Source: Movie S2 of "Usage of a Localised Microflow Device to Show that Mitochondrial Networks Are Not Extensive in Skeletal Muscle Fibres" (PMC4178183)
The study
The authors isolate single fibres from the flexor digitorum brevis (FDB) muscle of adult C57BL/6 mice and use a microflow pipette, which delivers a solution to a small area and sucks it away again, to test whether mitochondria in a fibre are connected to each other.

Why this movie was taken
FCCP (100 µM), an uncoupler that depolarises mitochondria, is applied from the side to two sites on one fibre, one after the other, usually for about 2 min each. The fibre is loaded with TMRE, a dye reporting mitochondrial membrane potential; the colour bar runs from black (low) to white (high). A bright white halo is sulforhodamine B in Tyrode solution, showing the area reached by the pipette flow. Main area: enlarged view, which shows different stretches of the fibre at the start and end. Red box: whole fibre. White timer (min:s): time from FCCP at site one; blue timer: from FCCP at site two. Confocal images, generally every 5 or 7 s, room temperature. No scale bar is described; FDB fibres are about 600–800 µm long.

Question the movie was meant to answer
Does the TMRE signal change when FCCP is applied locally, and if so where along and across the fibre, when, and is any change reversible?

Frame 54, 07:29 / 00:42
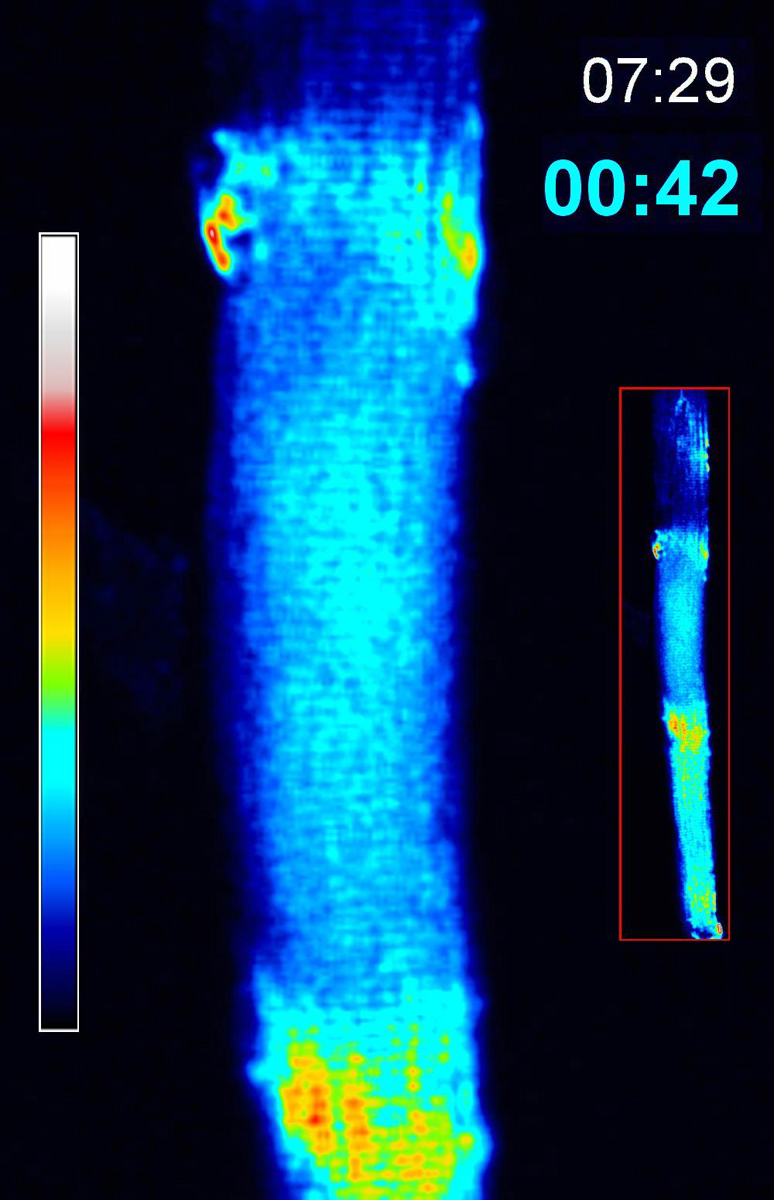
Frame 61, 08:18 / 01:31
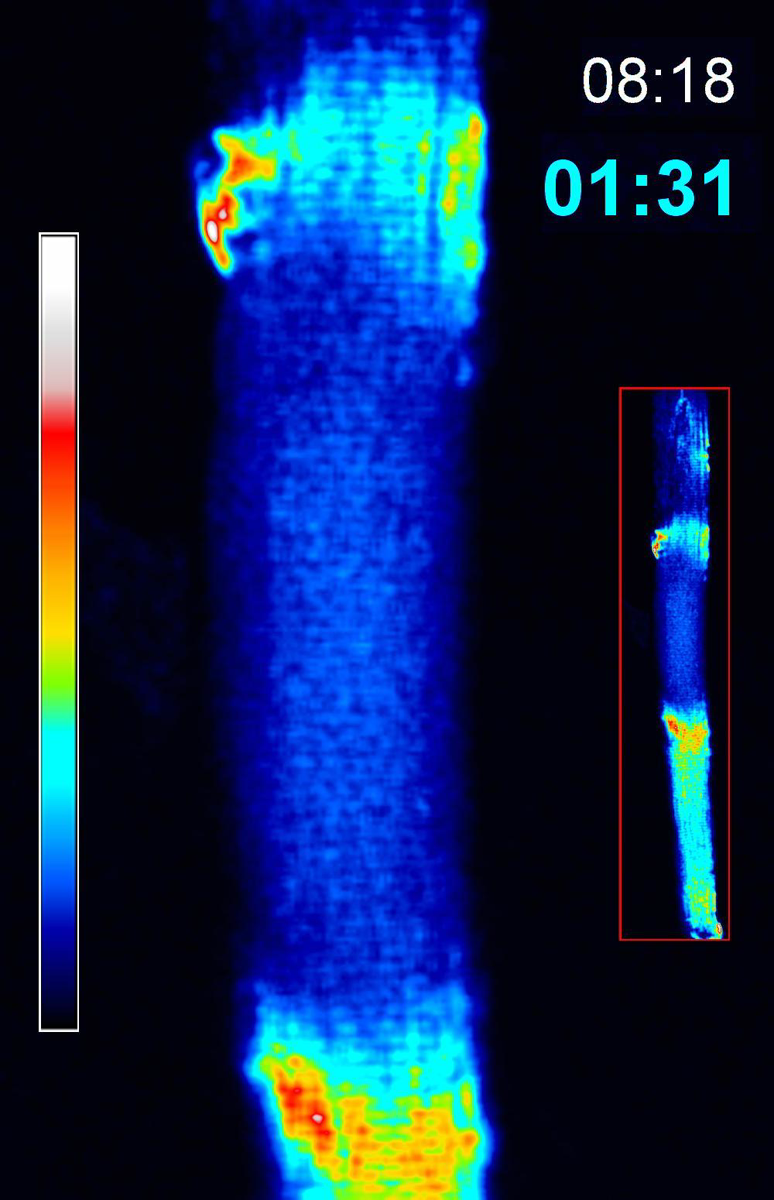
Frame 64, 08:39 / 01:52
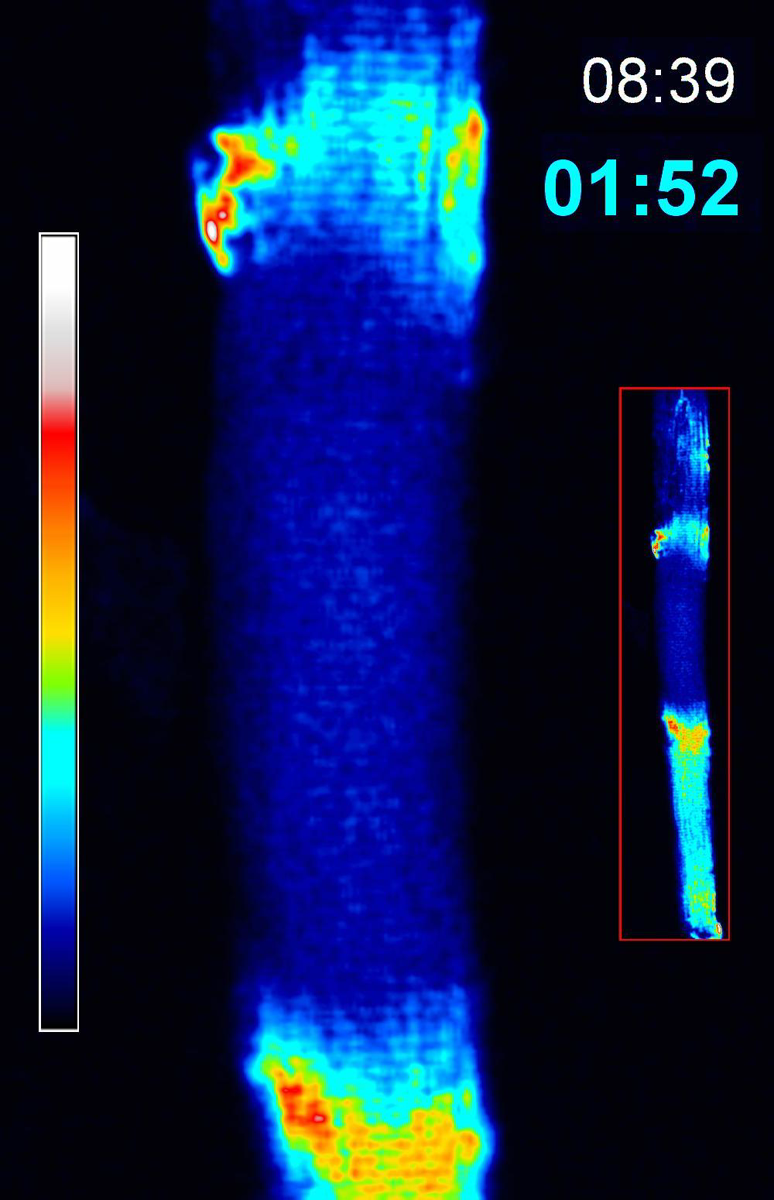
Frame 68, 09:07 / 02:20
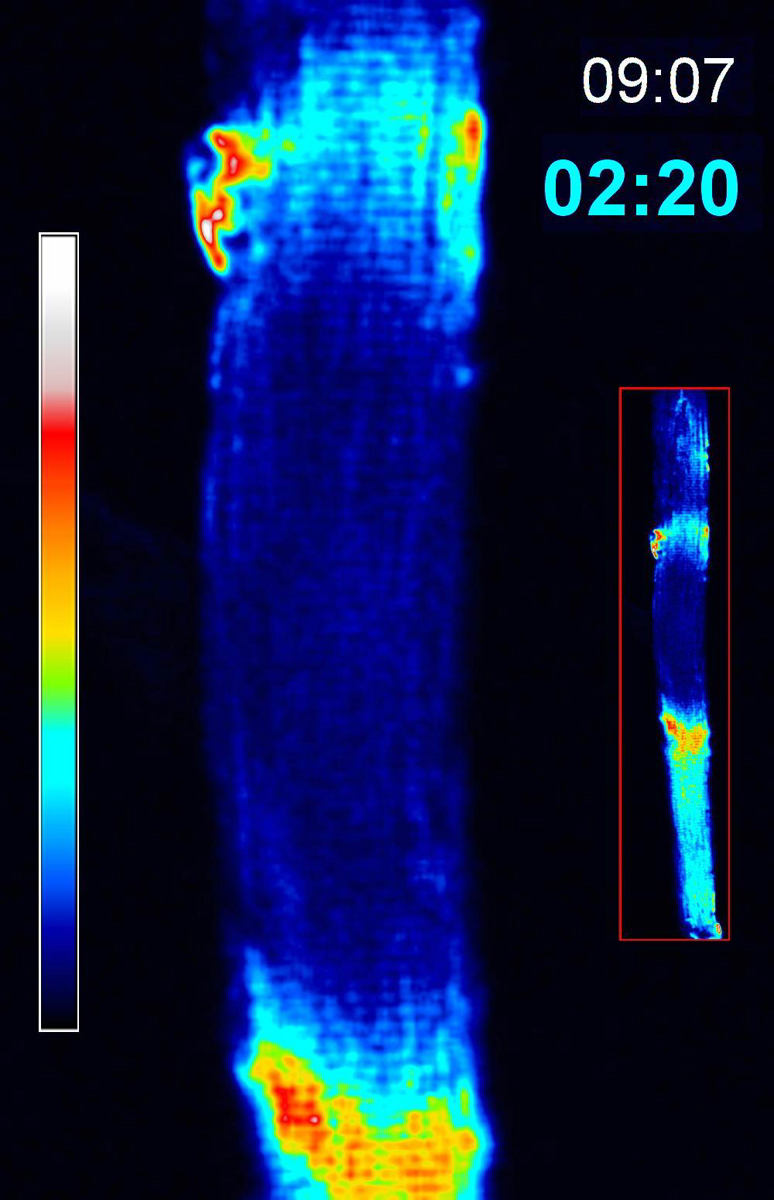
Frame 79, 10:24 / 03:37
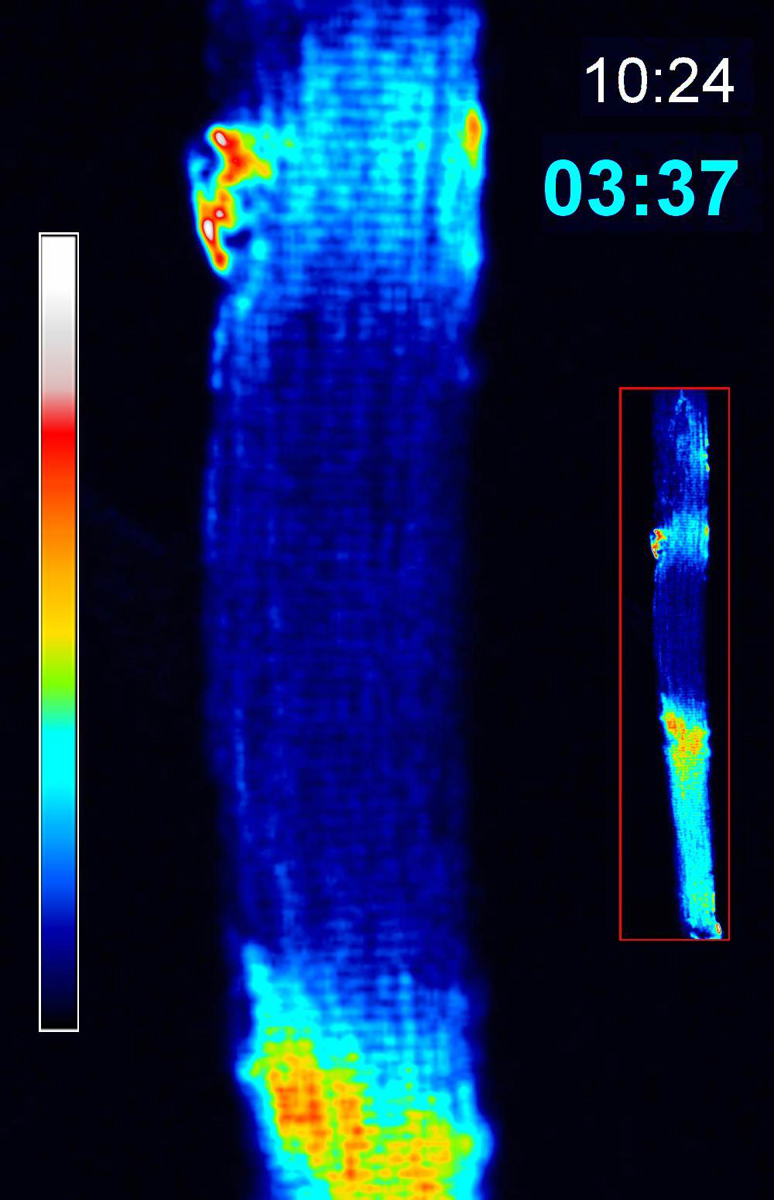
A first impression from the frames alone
Dye released at site two works as an unplanned TMRE re-addition test and shows that part of site one has repolarised. Seen: this margin stays dim and nearly static late in the site-one recording. It reloads within tens of seconds of FCCP at site two, then rows deeper in the formerly dark zone fill in an ordered transverse pattern. Known: polarised matrices accumulate TMRE. Inference: lack of dye, more than lack of potential, held the signal down there. Raw TMRE intensity after washout would therefore underestimate recovery. The loading front also shows how far dye travels inside the fibre before polarised mitochondria capture it.

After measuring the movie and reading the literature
Dark mitochondria refill when dye arrives from nearby
In one muscle fibre, a strip of mitochondria emptied of voltage dye by a local uncoupler stayed dim after washout but refilled within two minutes when a second dose released dye next door, so that strip had probably regained its voltage and was mainly short of dye.

In this fibre TMRE leaves mitochondria under the first FCCP stream and hardly returns after washout. The first reader proposed that part of this dark stretch had repolarised but lacked dye, and that FCCP at site two supplied it by accident. The decisive controls, vehicle at site two and fresh TMRE in the bath, do not exist here, and only one fibre is shown. Within those limits the pixels support the idea for the strip nearest site two, and say nothing firm about the rest of site one.

In rows 600-700, inside the first application area, 39 of 45 small blocks had emptied below 0.3 of rest. After dose 2, 37 of those 39 passed 0.5 and 27 passed 0.7. The middle rows changed at under 2 units/min beforehand and at 44 units/min afterwards, peaking at 0.84-0.92 of rest. The front advanced about 22 µm between 21 and 133 s, with centre and far side ahead of the near flank. Deeper, in rows 540-600, only 1 of 23 emptied blocks passed 0.5.

The returning signal looks mitochondrial. Striation regained its resting contrast while the releasing zone was diffuse, and fine texture matched the pre-FCCP image at 0.86-0.89 against 0.32-0.46 when displaced axially. In 36 of 39 blocks the signal ended over 1.5 times that of the site-two core, so dye collected against its gradient. That these mitochondria were polarised is inferred from this, not measured.

Several results narrow the claim. Edges refill slowly without any new dose, at 2.7-4.1 units/min at site one and 6.4-8.0 at site two's lower edge, so dose 2 speeds up a process already possible. The far part of site one lost signal in the unrecorded gap and is a poor control. Untouched fibre brightened by about 15% across the gap. The strip lost about 15% after its peak. It also gained up to 1.9 times more per row than the naive flank, which I cannot explain. Movie S1 has no second source.

The paper anticipates the principle: released dye is taken up by neighbours, and little free TMRE limits recovery. It does not mention refilling of site one, and Fig 3's site-two panels lie below that strip. PMC5404225 likewise reports uptake of released TMRE by surrounding mitochondria. What remains new is modest: a single-fibre re-loading test, direct evidence for a caveat the authors only argued, with no effect on their conclusion about limited coupling.

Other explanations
1. Ongoing spontaneous recovery or redistribution (5%). For: edges rise at 2.7-8.0 units/min without a new dose. Against: 44 units/min starting with dose 2 and moving as a front.

2. Free cytosolic dye or nonspecific binding (3%). For: dye is moving through. Against: striation contrast and resting texture return, and 36 of 39 blocks end above the source.

3. Margin only partly depolarised at site one (4%). For: FCCP dose may be graded at the edge. Against: 39 of 45 blocks emptied below 0.3 F0, like the core. If true, dye limitation stands but 'repolarised' weakens.

4. Focus, view or display change (<1%). The view switch and the 15% brightness step precede the reload by 5 frames or more; no drift across the rise was measured.

5. Dye carried outside the fibre by pipette flow: possible for the superficial cluster; less likely deeper in, where the centre leads. It would change the route, not the conclusion about potential.

6. FCCP or calcium at site two changing potential in the margin: untested. Fig 4 shows calcium rising only at the exposed site.

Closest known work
PMC4178183 (source, opened): the same movie. Same: neighbours take up released TMRE; low free dye is said to limit recovery. Differs: neighbours described are unexposed ones; refilling of the earlier site is not mentioned.

PMC5404225 (passages read): nearest outside paper. Microbeam irradiation of single mitochondria in cultured cells releases TMRE that surrounding mitochondria take up; it also describes later repolarisation and depolarisation of irradiated mitochondria. Differs: in the passages read, no dye released at a second site reloads an earlier, emptied one.

PMC3587568 (passages read): FCCP moves TMRM from a mitochondrion to adjacent cytosol; no reuptake by previously depolarised mitochondria in those passages.

What is left as new: one fibre in which a previously uncoupled strip is reloaded by dye from a second uncoupling. Ten searches found no equivalent, in openly licensed papers only.

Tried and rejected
The far part of site one as a flat control: kept only as weak evidence, because its upper rows lost much of their signal in the unrecorded gap (49 to 28); dye, focus or further FCCP could explain that and cannot be separated. A first striation metric dominated by non-periodic power was replaced by amplitude at 15 px. Unshifted texture correlation was only 0.32; it was repeated with a small shift search and displaced nulls. Phase correlation in late frames jumped by about 580 px as the fibre pattern changed, so it was not used. Dye mass balance was not used: lower flank cut off, bleaching unknown. No diffusion constant: the front exponent is 0.39, 0.51 or 0.79 depending on the assumed edge.

